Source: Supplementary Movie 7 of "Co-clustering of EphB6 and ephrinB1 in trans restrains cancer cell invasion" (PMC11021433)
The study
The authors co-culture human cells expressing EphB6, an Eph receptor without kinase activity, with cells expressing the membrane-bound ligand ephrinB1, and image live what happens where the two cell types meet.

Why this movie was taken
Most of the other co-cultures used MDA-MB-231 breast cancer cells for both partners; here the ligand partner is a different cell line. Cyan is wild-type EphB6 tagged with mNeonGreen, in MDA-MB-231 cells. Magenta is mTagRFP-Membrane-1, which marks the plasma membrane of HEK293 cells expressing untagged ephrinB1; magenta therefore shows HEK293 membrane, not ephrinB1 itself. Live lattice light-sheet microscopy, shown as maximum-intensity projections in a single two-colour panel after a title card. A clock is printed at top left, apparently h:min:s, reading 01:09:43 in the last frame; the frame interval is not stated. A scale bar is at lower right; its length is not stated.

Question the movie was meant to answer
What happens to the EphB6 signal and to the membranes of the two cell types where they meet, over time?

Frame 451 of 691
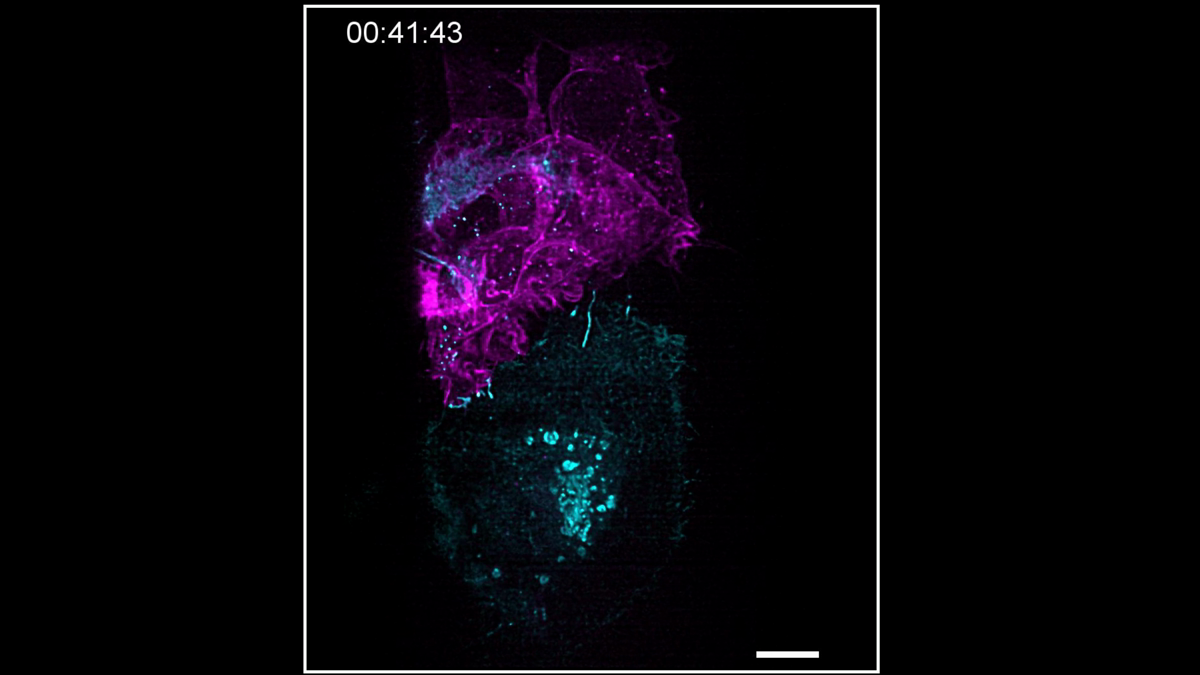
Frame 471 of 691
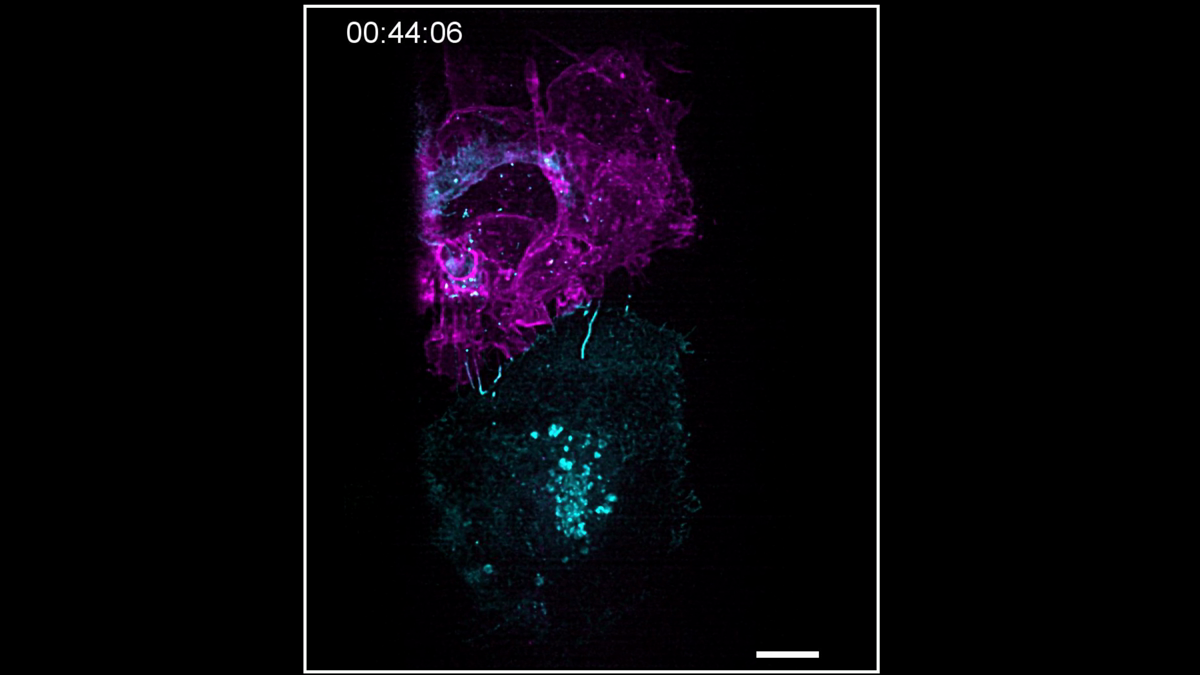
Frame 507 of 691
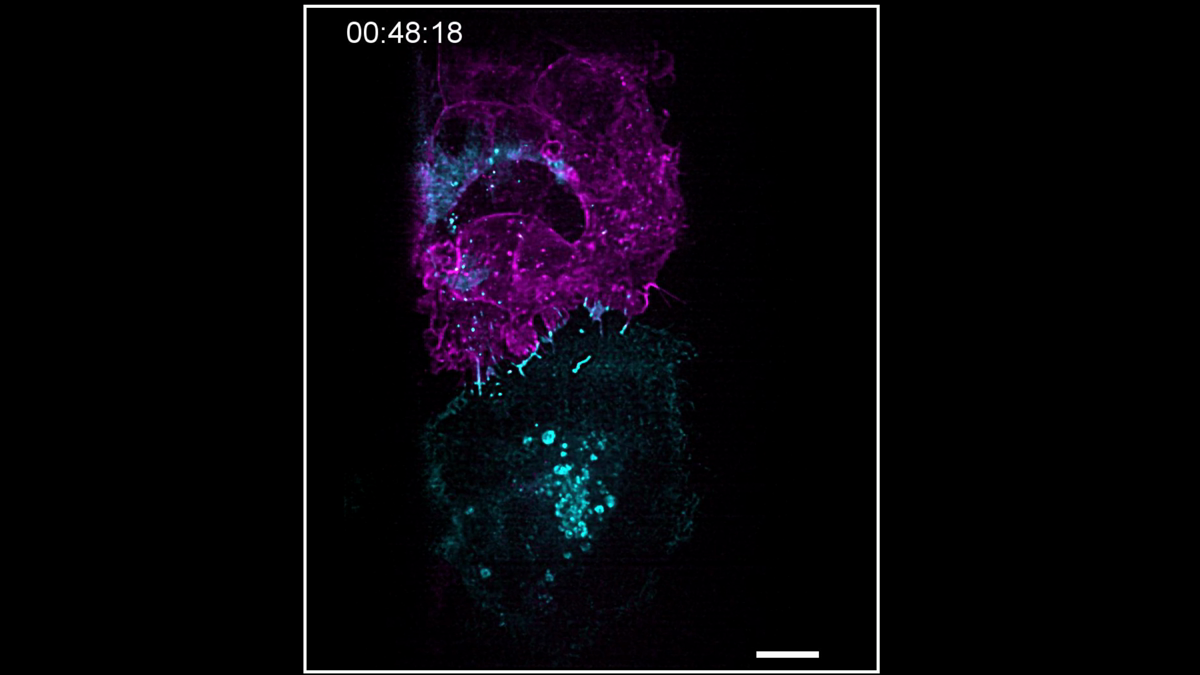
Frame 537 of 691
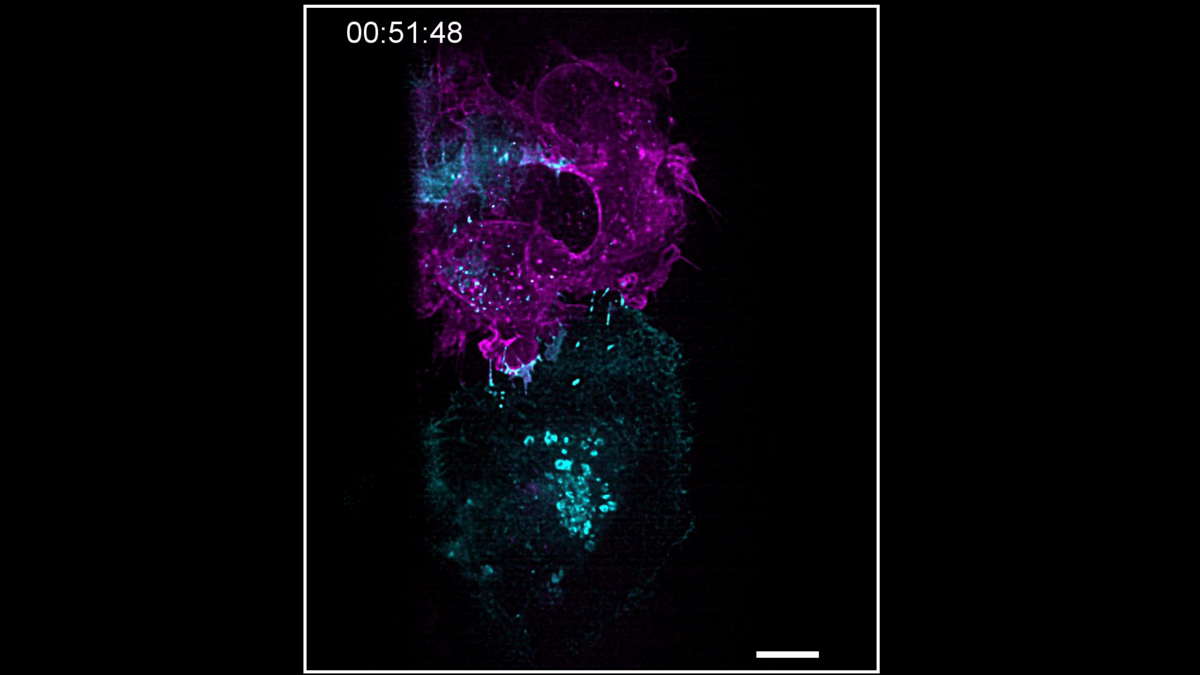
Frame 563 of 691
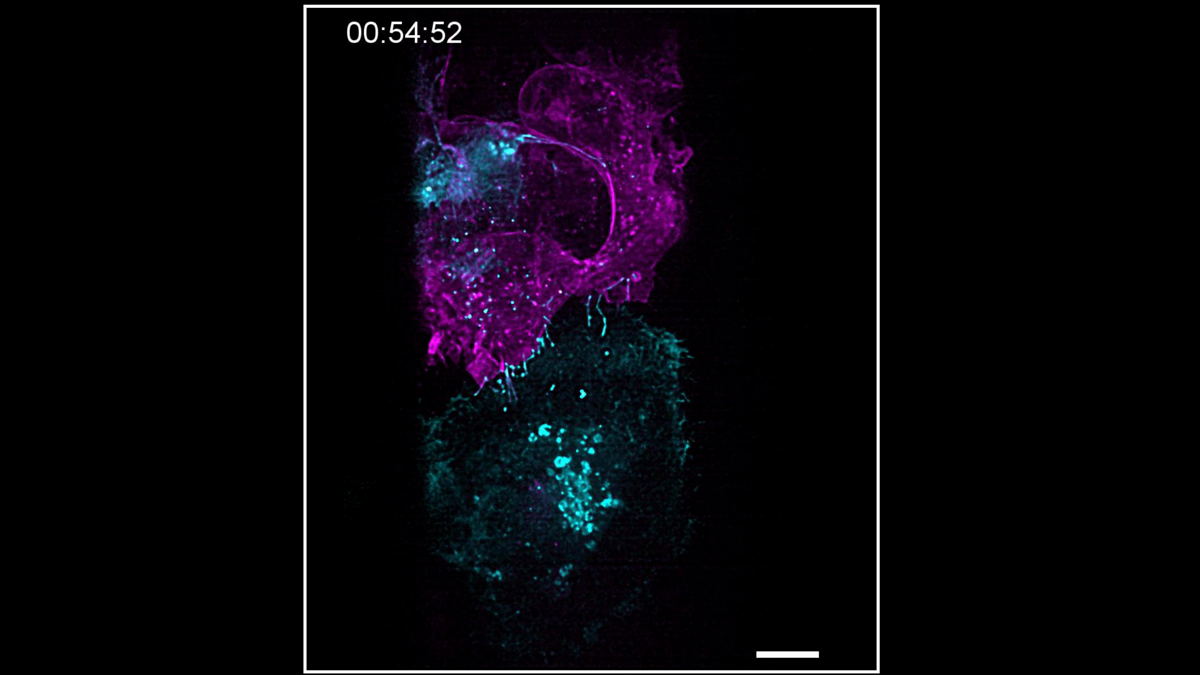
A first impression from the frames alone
Tubules are cut near the margin; the outer stump stays with the HEK293 side while the inner piece kinks, compacts and moves in. Frames: a gap opens at the fork by about 46:51. The inner piece becomes free, swings and kinks by 48:18, and is a compact oval by 51:48. The neighbouring rod does the same at 49:11-49:39, and the event repeats at about 1:00:51. Inference: this is membrane scission with release of tension, not signal loss, because both ends stay visible and the free piece changes orientation. Cutting at a repeatable place just inside the margin suggests local scission machinery or a point of highest tension. The pieces are far longer than ordinary endocytic vesicles.

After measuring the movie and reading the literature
Receptor-coated tubes break and inner pieces drift in
At one contact between a receptor cell and ligand cells, long receptor-coated tubes broke apart at least four times; the outer part stayed on the ligand-cell side while the inner part shrank to a small body or beads, and in three of the four moved clearly deeper into the receptor cell.

When a HEK293 cell bearing ephrinB1 pushes a thin protrusion into an EphB6 cell, the paper's model is that EphB6 membrane wraps it, giving the bright cyan rod. The paper presents these tubules as stable and resistant to endocytosis. The first reader saw them cut.

What cannot be tested comes first. This video is a projection with clipped display, so it cannot exclude a thin tether, show a closed lumen or identify scission machinery. Whether HEK membrane travels inside the piece is unproven: its red signal exceeds that of perinuclear bodies, but colour compression alone reproduces most of that.

What is seen is solid. The long rod is one object at frame 491; at 495 (46:54) a dark gap crosses it in both channels. The outer prongs keep their magenta membrane and withdraw to the HEK edge. The inner piece turns, folds, shortens from 43 to 9-10 px in about five minutes and drifts inward for more than ten. Both sides stay bright and no frames repeat there. I count four clear breaks, at 109-111, 493-495, 515-519 and 613-615, and two crowded ones. The 109-111 event was not in the reader's list; its piece divides into about four beads. All are at one contact of one cell. Inner pieces move clearly inward in three of four; the 519 piece rounds but stays near.

Several measurements go against the fuller story. The main piece does not thicken as it shortens, and its summed signal falls to a third, so compaction without loss is not shown. It shortens slowly, mostly from the cut end, so release of tension is not shown. Cuts lie 37-46 px inside a rough margin estimate, but pieces also divide deeper in, so a set cutting place is only a hint. No cut was resolved in the four other movies, by eye.

The paper reports zero internalization from 44 protrusions in 30 minutes with MDA-MB-231 partners, and bulk uptake only in longer recordings. Here a first break occurs at about two minutes of clock time. This contrasts with the paper's account for this pairing only; partner cell, untagged ligand or expression level may explain it. The cut itself was not found in the text read, Figs 2-3 or the supplement search.

The nearest opened paper is the Gulp1 study of EphB2/ephrinB1 trogocytosis, with dynamin-linked scission into vesicles. What remains new is the pseudokinase receptor and a long tubule segment as the piece taken: a new case of a known kind.

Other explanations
1) A thin tether persists below detection (about 15%). For: projection, display-scaled video; the f519 piece stays near. Against: independent rotation and drift for more than 10 min in the main event.
2) EphB6 clusters slide apart along an intact tube (about 8%; the paper reports lateral diffusion of clusters along tubes). Against: the main gap is dark in the membrane channel too; the piece turns and folds.
3) Focus drift, bleaching or splicing (<3%). Against: both ends and neighbours stay sharp; no repeated frames.
4) The HEK protrusion breaks or pulls out first, leaving an empty EphB6-lined invagination that then pinches off (about 25-30%, compatible with uptake). For: stumps withdraw with the HEK edge; red in the piece is near the artefact level. Against: small red excess.
5) Mechanical tearing by HEK retraction rather than scission machinery: cannot be told apart here.

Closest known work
Nearest: PMC6781437 (opened at matching passages). Gulp1 controls EphB2/ephrinB1 trogocytosis; live imaging in HeLa shows contact, scission and vesicle internalization, with dynamin recruited. Same: ligand-cell membrane and clusters cut off and taken into the Eph cell. Left as new: EphB6 (a pseudokinase), pieces several times longer than wide cut from a tubule, outer stump, later division or shrinkage.
PMC11021433 (source, opened): same tubules; bulk internalization stated, zero uptake in 30 min; no cut described in what I read.
PMC5836524 (opened at matching passages): EphB2/ephrinB1 trans-endocytosis needs dynamin and clathrin. Same process class; no tubule severing in the passages read.
PMC11257967 (abstract only): review of protrusions as sources of transferred vesicles.

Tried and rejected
HEK membrane in the released piece from the red channel: higher than perinuclear bodies, but a synthetic chroma control and a static bead reproduce most of it; not shown. Compaction without loss: integral falls to a third and width does not grow; not shown. Fast elastic recoil: not seen. Neighbouring rod: automatic tracking failed after f513, replaced by segments. Fixed cut place: piece tops cluster 37-46 px inside, but the margin estimate is crude and events share one contact. Two further events (f163, f173-175) kept as uncertain because rods overlap. Movies 2, 4, 5, 6: no cut resolved by eye.

